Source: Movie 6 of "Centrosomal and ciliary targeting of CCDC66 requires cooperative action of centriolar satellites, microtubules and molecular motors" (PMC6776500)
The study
The authors ask how CCDC66 reaches centrosomes and cilia in cultured human retinal pigment epithelial (RPE1) cells, and what centriolar satellites (protein granules without a membrane), microtubules and molecular motors contribute. Part of the work tracks single satellites in living cells.

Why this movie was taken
It is the microtubule-depolymerised condition of the tracking experiments. Interphase RPE1 cells stably express GFP-CCDC66, which labels satellites and the centrosome (shown in white/grey). Cells were treated with nocodazole, which depolymerises microtubules. The green marks are an overlay from the tracking software (detected satellites and their trajectories), not a fluorescent label. Single panel, confocal, 50 frames 0.375 s apart, printed clock 0 to 18.375 s. The length of the scale bar is not stated. One figure legend cites Movie 6 for a different experiment (microtubules co-stained), but the main text and the frames fit the nocodazole movie.

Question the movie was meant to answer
How do CCDC66-positive satellites move when microtubules have been depolymerised?

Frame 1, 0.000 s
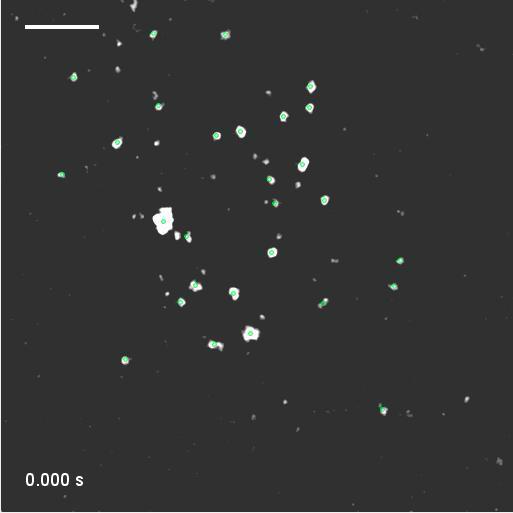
CCDC66 sits in two connected places in these interphase RPE1 cells: the centrosome, and centriolar satellites, membrane-less protein granules that store and deliver centrosomal and ciliary proteins. In cells with intact microtubules, satellites typically gather around the centrosome, because dynein carries them toward the minus ends anchored there while kinesins can carry them outward; runs alternate with pauses and diffusive wandering. Nocodazole sequesters tubulin, so the tracks shrink away. The experiment asks what motion is left: if directed runs need microtubules, GFP-CCDC66 granules should only jiggle or drift locally within crowded cytoplasm.

At the start, the satellites are dispersed. Dozens of discrete GFP-CCDC66 granules, bright and faint, lie far apart, and only a few sit beside the largest, brightest body, which is probably the centrosome, perhaps with satellites packed against it. A second, smaller bright body is more likely a satellite cluster, though without a centriole marker neither identity is certain. This scatter fits lost minus-end-directed gathering, but microtubules are unlabelled, so their absence rests on the treatment. The paired and lobed granules may be satellites touching or clumping. One frame says nothing about movement; the tracker has so far marked mainly the brighter granules, so the faintest will go unmeasured.

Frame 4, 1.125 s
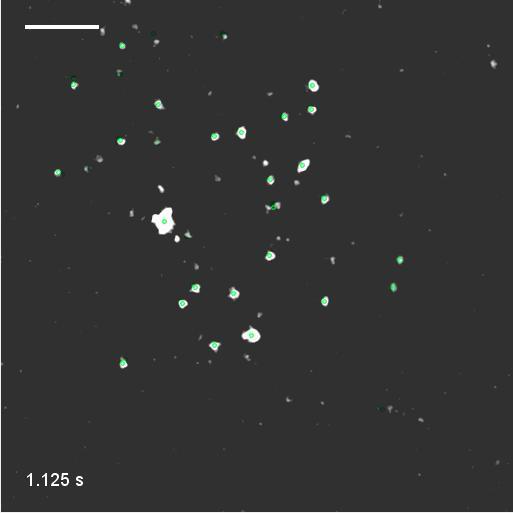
Over this first second the satellites stay in their own neighbourhoods: most bright GFP-CCDC66 granules shift by less than their own width, in differing directions, and none makes a sustained run toward or away from the probable centrosome. That body barely moves, so whole-cell drift is not hiding transport. This is what remains when motors lack tracks, probably thermal jostling plus stirring by actomyosin activity within a crowded, elastic cytoplasm.

A few granules wander further, including one far above the probable centrosome and one well above and to its left, each moving about one granule width. Small particles should be less confined, but dim ones are also located less accurately, so extra jitter need not be extra mobility. One second is too short to exclude rare runs on surviving microtubules.

Several faint granules dim or vanish, more likely leaving the focal plane than dissolving. The lobes I read as possible contacts or clumps change between neighbouring frames, so stable clumping or true fusion is not supported.

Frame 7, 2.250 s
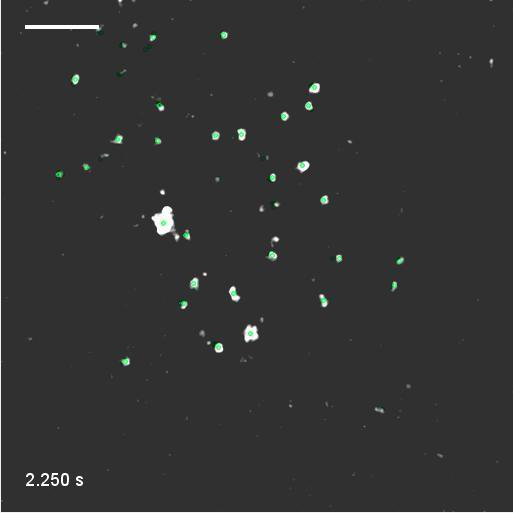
The satellites remain caged: by 2.25 s nearly every bright GFP-CCDC66 granule is still in its own neighbourhood, and the steps do not add up to runs. One granule near the cell's upper left shifts about its own width, then slips partly back. A fainter one to the right of the cell's middle also moves about one width, mostly in a single step, then nearly stops. Such short, uncoordinated steps suit diffusion in a crowded, elastic cytoplasm better than motors walking on tracks, though brief pulls on residual microtubules remain possible.

Two bright neighbours at the upper right draw closer without joining, so chance encounters probably continue without tracks. Satellites beside the probable centrosome stay there too; without transport, little seems to arrive or leave on this timescale.

A dim granule above and right of that body nearly disappears, then returns in the same place, supporting movement in and out of focus, or a signal near the detection limit, over dissolution.

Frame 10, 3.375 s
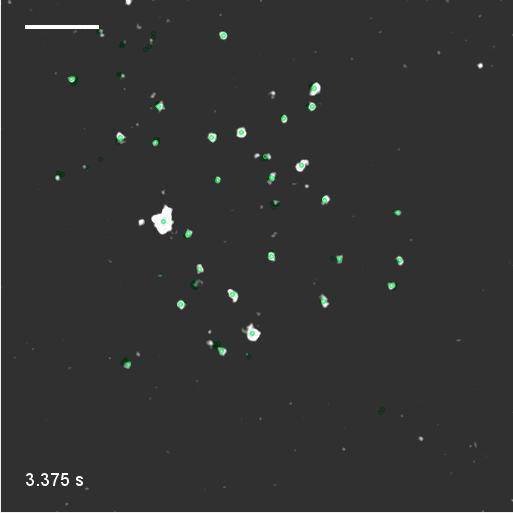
The satellites are still confined: over this further second most bright GFP-CCDC66 granules shift by less than their own width, and the larger moves do not continue. A granule beside the smaller bright body slips most of a width past its side in one step, ending slightly nearer to it, then nearly stops, as expected if cytoplasm or an actin meshwork gives way locally and then holds it. A motor run would usually carry on in the same direction.

Just below the probable centrosome, one bright granule fades while a neighbour about two widths away becomes the brighter of the pair. This could look like a jump, but both spots held signal beforehand, so two satellites exchanging brightness as they shift in focus is likelier.

Around the probable centrosome, one small satellite disappears and another brightens on the opposite side, with no visible path between them. My earlier remark that its neighbours simply stay put was too strong: short-range or out-of-plane motion evidently continues, though nothing shows directed delivery.

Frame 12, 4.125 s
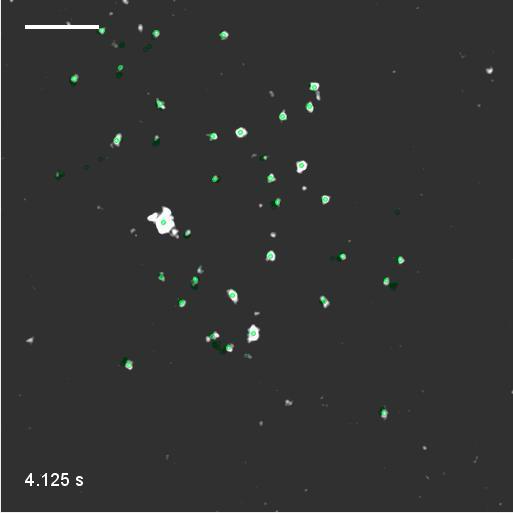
Caging still dominates, but the cages have some give: a few satellites shift and settle while most bright GFP-CCDC66 granules hold their neighbourhoods. Near the cell's right side, two granules slip roughly half to one width, mostly in the first step, then hardly advance, which fits local yielding of crowded cytoplasm better than sustained motor transport. Another, above the probable centrosome, drops out of sight at 3.750 s and reappears most of a width further outward, with the step itself unseen.

I said the granule beside the smaller bright body nearly stopped; it has since moved about another width toward that body over two steps, on a changed heading. This could be a chance bias in diffusion, local cytoplasmic flow or a brief pull on a surviving microtubule; so short a path cannot separate them.

The probable centrosome holds still while its surroundings change: the satellite on its left fades, then a lobe appears at its upper left. The small granule at its lower right is back where one sat until 2.250 s, so it was probably the same satellite moving through the focal plane, not a new arrival. Docking is not shown.

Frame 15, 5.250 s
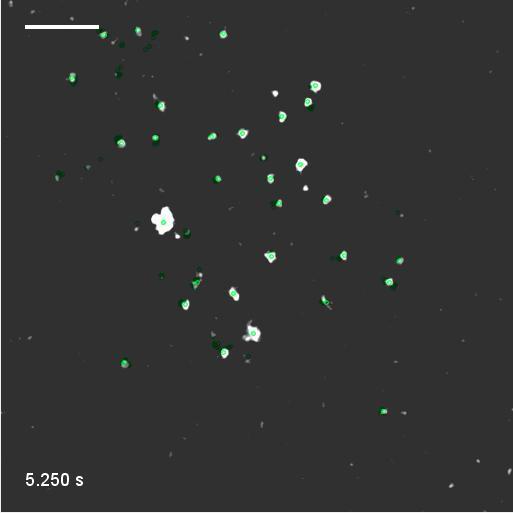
The satellites keep moving in short, reversible excursions. The granule that had approached the smaller bright body stays almost still until 4.875 s, then hops about one width away from it in a single step. That pause and reversal weaken a sustained pull or steady local flow; diffusion between loosely confining pockets of cytoplasm is likelier, though 0.375 s sampling cannot rule out a brief motor pull. Two satellites, one well above and left of the probable centrosome and one below it, shift about half a width, also mainly in the last step.

A dim granule just above the smaller bright body comes closer, then disappears as a lobe shows on that body's upper side. This may be a chance contact, but the path is broken, so attachment is not shown.

The lobes on the probable centrosome change again while its core holds position. Other granules vanish, and one far below and right of both bodies fades and returns in place, again supporting focal exchange over dissolution.

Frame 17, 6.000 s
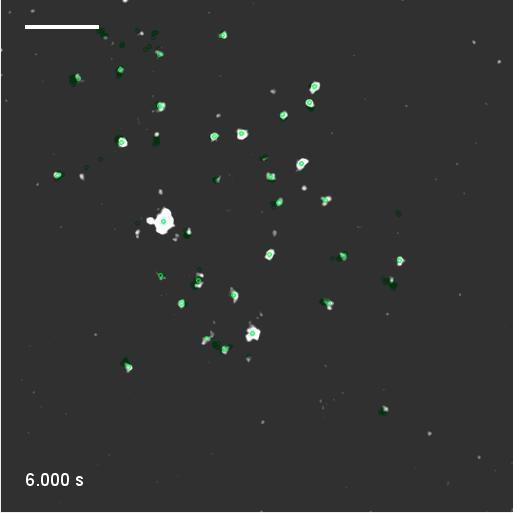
The satellites go on rattling inside cages that yield only a little. The granule that had hopped away from the smaller bright body shifts back toward it by about half a width, then partly reverses. The one below the probable centrosome slides half a width and stops. A third, at the cell's upper left, moves nearly a width, mainly in the last step, too recently to know whether it will continue. Headings differ between neighbours, so crowded diffusion or local actomyosin stirring remains likelier than shared flow or motor transport.

The lobe I suspected of touching the smaller bright body is replaced by faint granules just beyond it, so any contact was probably brief. The probable centrosome's core stays still while its left lobe stands out further and the granule at its lower right fades; this is turnover nearby, not demonstrated release or delivery.

Elsewhere, a bright granule right of centre dims and returns in place, again pointing to movement through focus. Such dropouts break up tracks, so longer excursions could be missed.

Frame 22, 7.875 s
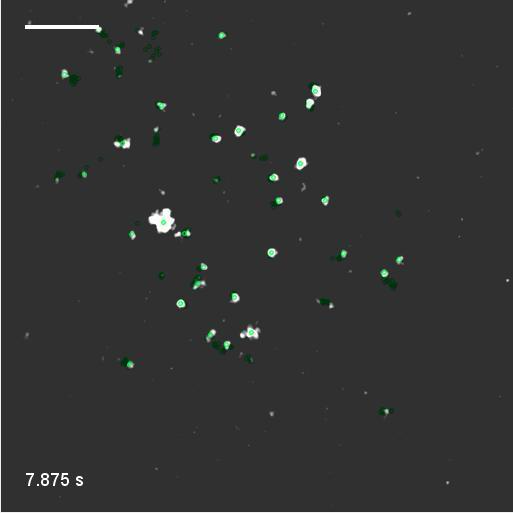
The satellites are still confined, but three now creep further than most, on different headings. Above the probable centrosome, one GFP-CCDC66 granule moves about a width outward between 6.000 and 7.125 s, then stops; with its earlier slips it has gained about two widths since 3.375 s. At the cell's right, another slides over a width inward by 7.125 s, then stops. The most run-like is at the far upper left: almost still until 7.125 s, it then moves over a width in two similar outward steps. Opposed headings argue against a shared flow; residual-microtubule transport cannot be excluded, but drift in yielding cytoplasm is likelier.

Below the probable centrosome, two touching granules come apart again by about a width after 6.75 s. They were distinct spots in the first seconds too, so two satellites meeting and parting is likelier than one splitting. At the cell's right, another granule still shows as the two dim spots already resolved by 4.5 s, and a bright one at the left shows two lobes from 7.125 s. Contacts seem loose.

The smaller bright body turns ragged while its centre stays put, strengthening the idea of a loose satellite cluster. The probable centrosome's core again holds position as lobes around it rearrange.

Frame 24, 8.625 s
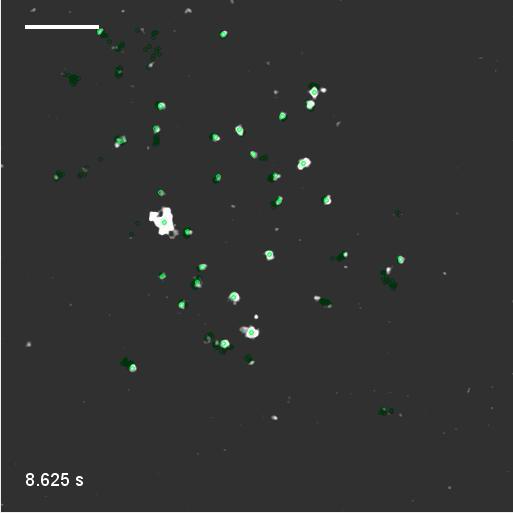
The satellites remain caged without microtubules, and the best candidate for a motor run gains no support: the far upper-left granule stops advancing, dims close to where it was at 8.250 s, then disappears. It probably left the focal plane, so later travel cannot be excluded. The granule that crept outward above the probable centrosome and the one that slid inward at the cell's right also just waver in place. Most bright GFP-CCDC66 granules again shift by less than their own width.

The probable centrosome's core holds still while its left lobe stands apart as a separate granule at 8.250 s, then appears joined again. That suggests a satellite loosely held beside it, moving a fraction of its width or shifting in focus, rather than release and recapture. The granule at its lower right fades without any visible path inward.

The smaller bright body regains a compact outline, so the raggedness I noted was temporary. A small spot also returns just above it, where one has come and gone since the start, so it need not have been shed by the body. The two spots at the cell's right stay apart while their relative brightness changes, favouring two particles at different depths over one dividing satellite.

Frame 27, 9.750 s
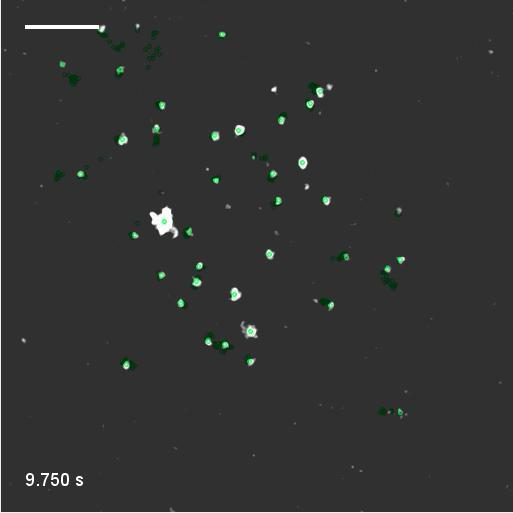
The satellites still rattle in place, but one pair now moves together. At the cell's upper right, a bright GFP-CCDC66 granule and its small companion shift the same way by roughly half to one width, mostly by 9.375 s, while the neighbour just below stays put. A link between them or a shared push from nearby cytoplasm is likelier than broad flow; the companion is unresolved in one frame, so attachment is unproven.

The granule well below and left of the smaller bright body slides nearly a width back onto ground it had covered, as caged diffusion would allow.

The far upper-left run candidate probably returns: a dim granule appears just beyond where it vanished, then creeps less than a width further outward. This supports focal loss and reopens slow outward drift, though not a sustained fast run.

The probable centrosome's core holds still. A curved extension forms at its lower right from nearby faint signal, without a visible incoming satellite, so delivery remains unshown.

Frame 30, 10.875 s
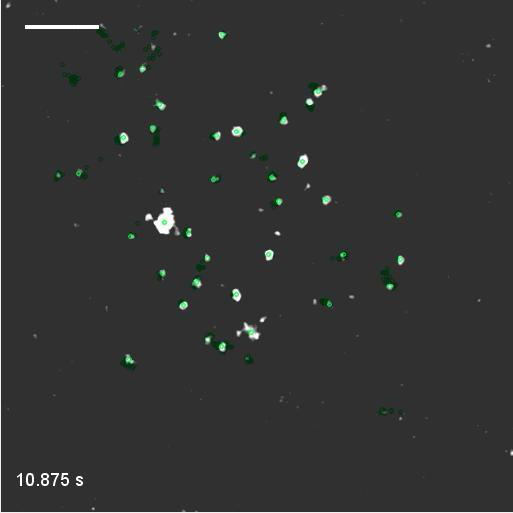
The satellites are still mostly caged, and the next run-like candidate has a heading that argues against transport to the centrosome. Of the two GFP-CCDC66 granules that separated below the probable centrosome, the upper one barely moves until 10.125 s, then slides more than a width in two similar steps while its partner holds place. Its path passes the centrosome at nearly constant distance. That isn't net minus-end gathering, though a short ride on a surviving, non-radial microtubule can't be excluded; diffusion is likelier.

At the cell's right, a granule slips about two widths back over ground already tracked, mostly in the last step, if it is the same satellite. The far upper-left granule flickers out and shows no further outward drift.

The centrosome's curved extension breaks into a small spot and fades, and its left satellite detaches again, so lasting accumulation isn't supported. The smaller bright body is ragged once more, as expected for a loose cluster.

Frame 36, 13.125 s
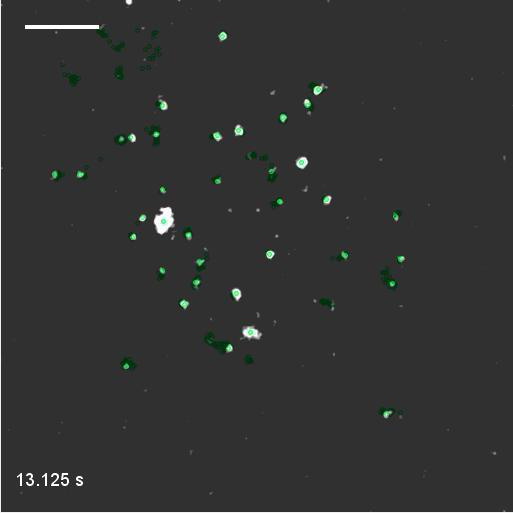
The satellites keep retracing their ground without microtubules, and the latest run candidate reverses. Below the probable centrosome, the GFP-CCDC66 granule that had slid away drifts about a width back toward its partner over several small steps. That strengthens diffusion in a yielding cage over a motor ride. The granule that had crept outward above the probable centrosome also hops sideways, then comes about a width back toward that body. Beside the smaller bright body, another satellite moves nearly a width back toward that body, mostly by 11.625 s, then just wavers.

The probable centrosome holds still as its left satellite, clearly separate by 12.000 s, edges nearly a width outward. This suggests weak tethering, if any, and is too short to call outward transport. At its lower right, a spot brightens at 11.625 s and fades almost in place, so incorporation isn't shown.

At the cell's left, the bright granule that showed two lobes at 7.1–7.9 s again resolves into two spots in the last frame, which favours a loose pair. Two upper-left satellites disappear while one far below and right returns, again favouring focal exchange.

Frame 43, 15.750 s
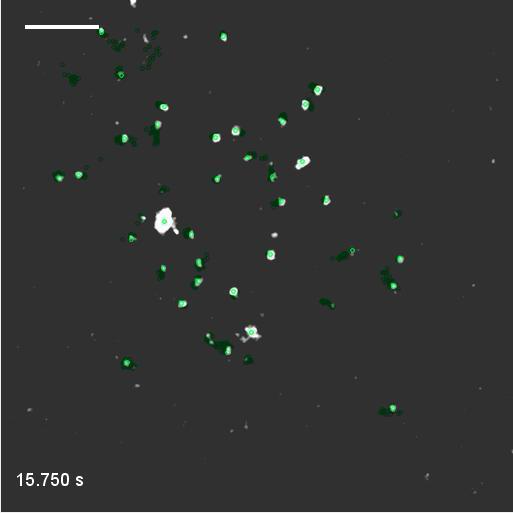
The satellites remain caged over these 2.6 s, with a few small excursions but no sustained run. The GFP-CCDC66 granule above the probable centrosome waits until 13.875 s, then creeps over a width away from it in mostly shrinking steps, first over ground it had covered and finally about half a width beyond. The slowing fits a yielding cage better than steady kinesin transport, though the repeated outward bias leaves slow transport open. Another, right of the cell's middle, hardly moves until 15.000 s, then shifts over a width outward while dimming, too recently to judge.

The possible loose pair at the cell's left separates, overlaps, separates again and is a single spot from 15.375 s. This could be repeated contact or one partner leaving focus; lasting fusion isn't shown. The bright granule at the upper right is elongated again from 15.000 s, as it was in the first second, so an unresolved pair or an uneven cluster is likelier than a new division.

The centrosome's left satellite flickers but drifts no further outward. A short extension appears at the centrosome's lower right only at the end, so docking remains unshown.

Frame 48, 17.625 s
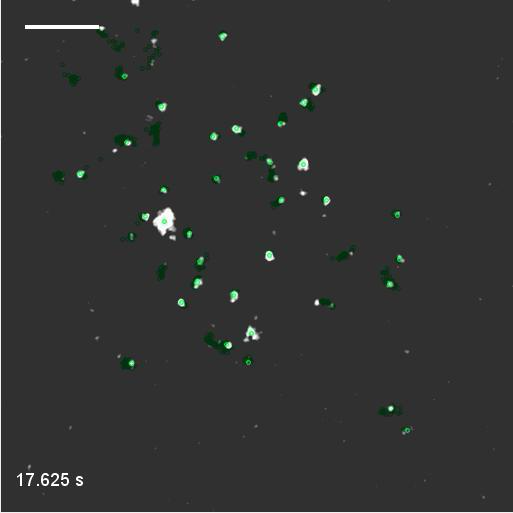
The satellites are still caged, and none of the unfinished leads from the last interval becomes transport. The GFP-CCDC66 granule that had crept outward above the probable centrosome slips half a width or more back by 16.500 s, then drops out, leaving only faint signal further out whose identity is unclear. The one right of the cell's middle flickers near its last position instead of continuing. The elongated one at the upper right becomes compact again; the spot that brightens below it at 16.875 s has sat there, blinking, since the start, so it is a separate satellite and not a split-off piece.

Near the smaller bright body, two satellites trade visibility: both show at 16.500 s, then only the inner, then both, then the inner again. Another pair, at the cell's right, does much the same. Some single-step hops I described earlier may therefore have been neighbours swapping focus, which would make true motion even smaller.

The probable centrosome holds still. Its lower-right extension shrinks, then small spots reappear there, without docking or delivery shown. A satellite just beside it disappears and returns in place by 17.625 s, again favouring focal exchange over dissolution.

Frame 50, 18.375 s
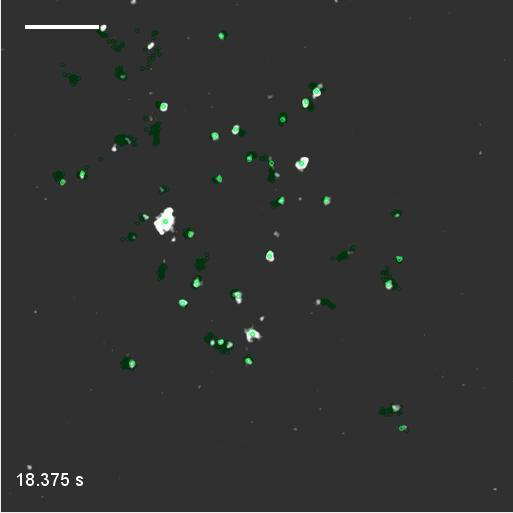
The satellites end as they began, caged and scattered: over these last steps most bright GFP-CCDC66 granules shift by less than their own width and none starts a run. Across the whole 18 s, tracked positions mostly form compact patches a few widths across. A few are streaks of about two or three widths, but they disagree in direction: outward above the probable centrosome, slowly inward for a dim satellite below it, and out-and-back at the cell's right. At least one streak, above and right of that body, joins two neighbouring satellites that alternate in visibility. That is what crowded diffusion predicts once tracks are lost, though without an untreated cell here the movie alone cannot show how much motion nocodazole removed.

Beside the smaller bright body, the region I followed as one wandering satellite now shows three granules in a row. Its "back-and-forth" was probably partly neighbours alternating in focus, so my reading of pauses and reversals there was too confident.

The probable centrosome's core still holds position. Its lower-right spots vanish, then one returns, while the satellites above and left dim almost in place. Other satellites reappear on old ground, so focal exchange remains likelier than dissolution, and delivery is never shown.

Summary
Centriolar satellites normally gather round the centrosome with the help of dynein on microtubules, and nocodazole disperses them (PMC5219025). Without tracks, GFP-CCDC66 granules are left to diffusion, actomyosin stirring and confinement by crowded cytoplasm. At 0 s the satellites are scattered, with a few beside the brightest body, probably the centrosome. Over 18.375 s most bright satellites stay in their neighbourhoods, typically displaced by about half a granule width after 6 s, while that body barely moves. The spread grows more slowly than free diffusion would give. The cages give a little: satellites slip about a width and stop (3.4–6 s). The longest excursions stall, reverse or leave focus. One satellite above the probable centrosome gains about two widths outward (3.4–7.1 s), returns by one, then goes out again before vanishing after 16.5 s; one at the right slides about two widths inward by 7.1 s and is back by 10.9 s; one at the upper left advances at 7.5–7.875 s, then fades. Lobes and spots around the probable centrosome come and go, but no satellite is seen to travel in and dock. Granules often vanish and return in place, suggesting focal exchange rather than dissolution.

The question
With microtubules depolymerised, CCDC66-positive satellites show short, uncoordinated, mostly confined movements, without sustained fast runs toward or away from the probable centrosome. Comparing 0, 7.875, 13.125 and 18.375 s shows most bright satellites near their starting places, and the few streaks at 18.375 s disagree in direction. The sampling is fast enough to catch runs: in the study's Movie 8, taken at the same interval, satellites visibly travel several widths in 2–3 s. Straight moves beyond about 1.3 widths in 1.9 s made up 2.4% of track windows there and 0.4% here. That movie's treatment was not established, so it is a check on the method, not a proven untreated control. The movie answers how satellites move fairly clearly, but why only partly: with no microtubule label, surviving tracks cannot be excluded. Brief pulls between samples, vertical motion and excursions hidden by focal loss remain possible; neighbours swapping focus could also mimic hops.

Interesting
1. Satellites remain beside the probable centrosome: the left one stands apart and appears rejoined (8.250–10.5 s), then stays separate but close, and a spot at the lower right reappears in almost the same place after dropping out (0–12.4 s). This could mean weak, microtubule-independent tethering, or mere confinement nearby. Confidence is low to moderate. Test with a centriole marker, fast three-dimensional imaging, and PCM1 or pericentrin depletion.

2. Fainter granules jitter more from frame to frame, but the extra spread over 3 s, beyond that jitter, shows no clear dependence on size among 27 tracked bodies. Size-dependent caging is therefore not supported here; poorer localisation of dim granules explains the difference as well. In fibroblasts, blocking myosin II cut small-scale vesicle motion at least several-fold, whereas losing microtubules changed it little (PMC6125338), so satellites may likewise be stirred by myosin. Confidence is low for satellites. Test with fixed cells to measure localisation error, then blebbistatin or actin disruption.

3. Satellites touch and part without visible lasting fusion: one pair below the probable centrosome and one at the left separate and overlap more than once, the smaller bright body alternates between compact and ragged (7.875–13.125 s), and one pair shifts together (9.375 s). Satellites may adhere loosely rather than merge like liquid droplets. Confidence is low to moderate, since focal overlap could mimic contact. Test with three-dimensional super-resolution imaging, two-colour satellites and photobleaching recovery.

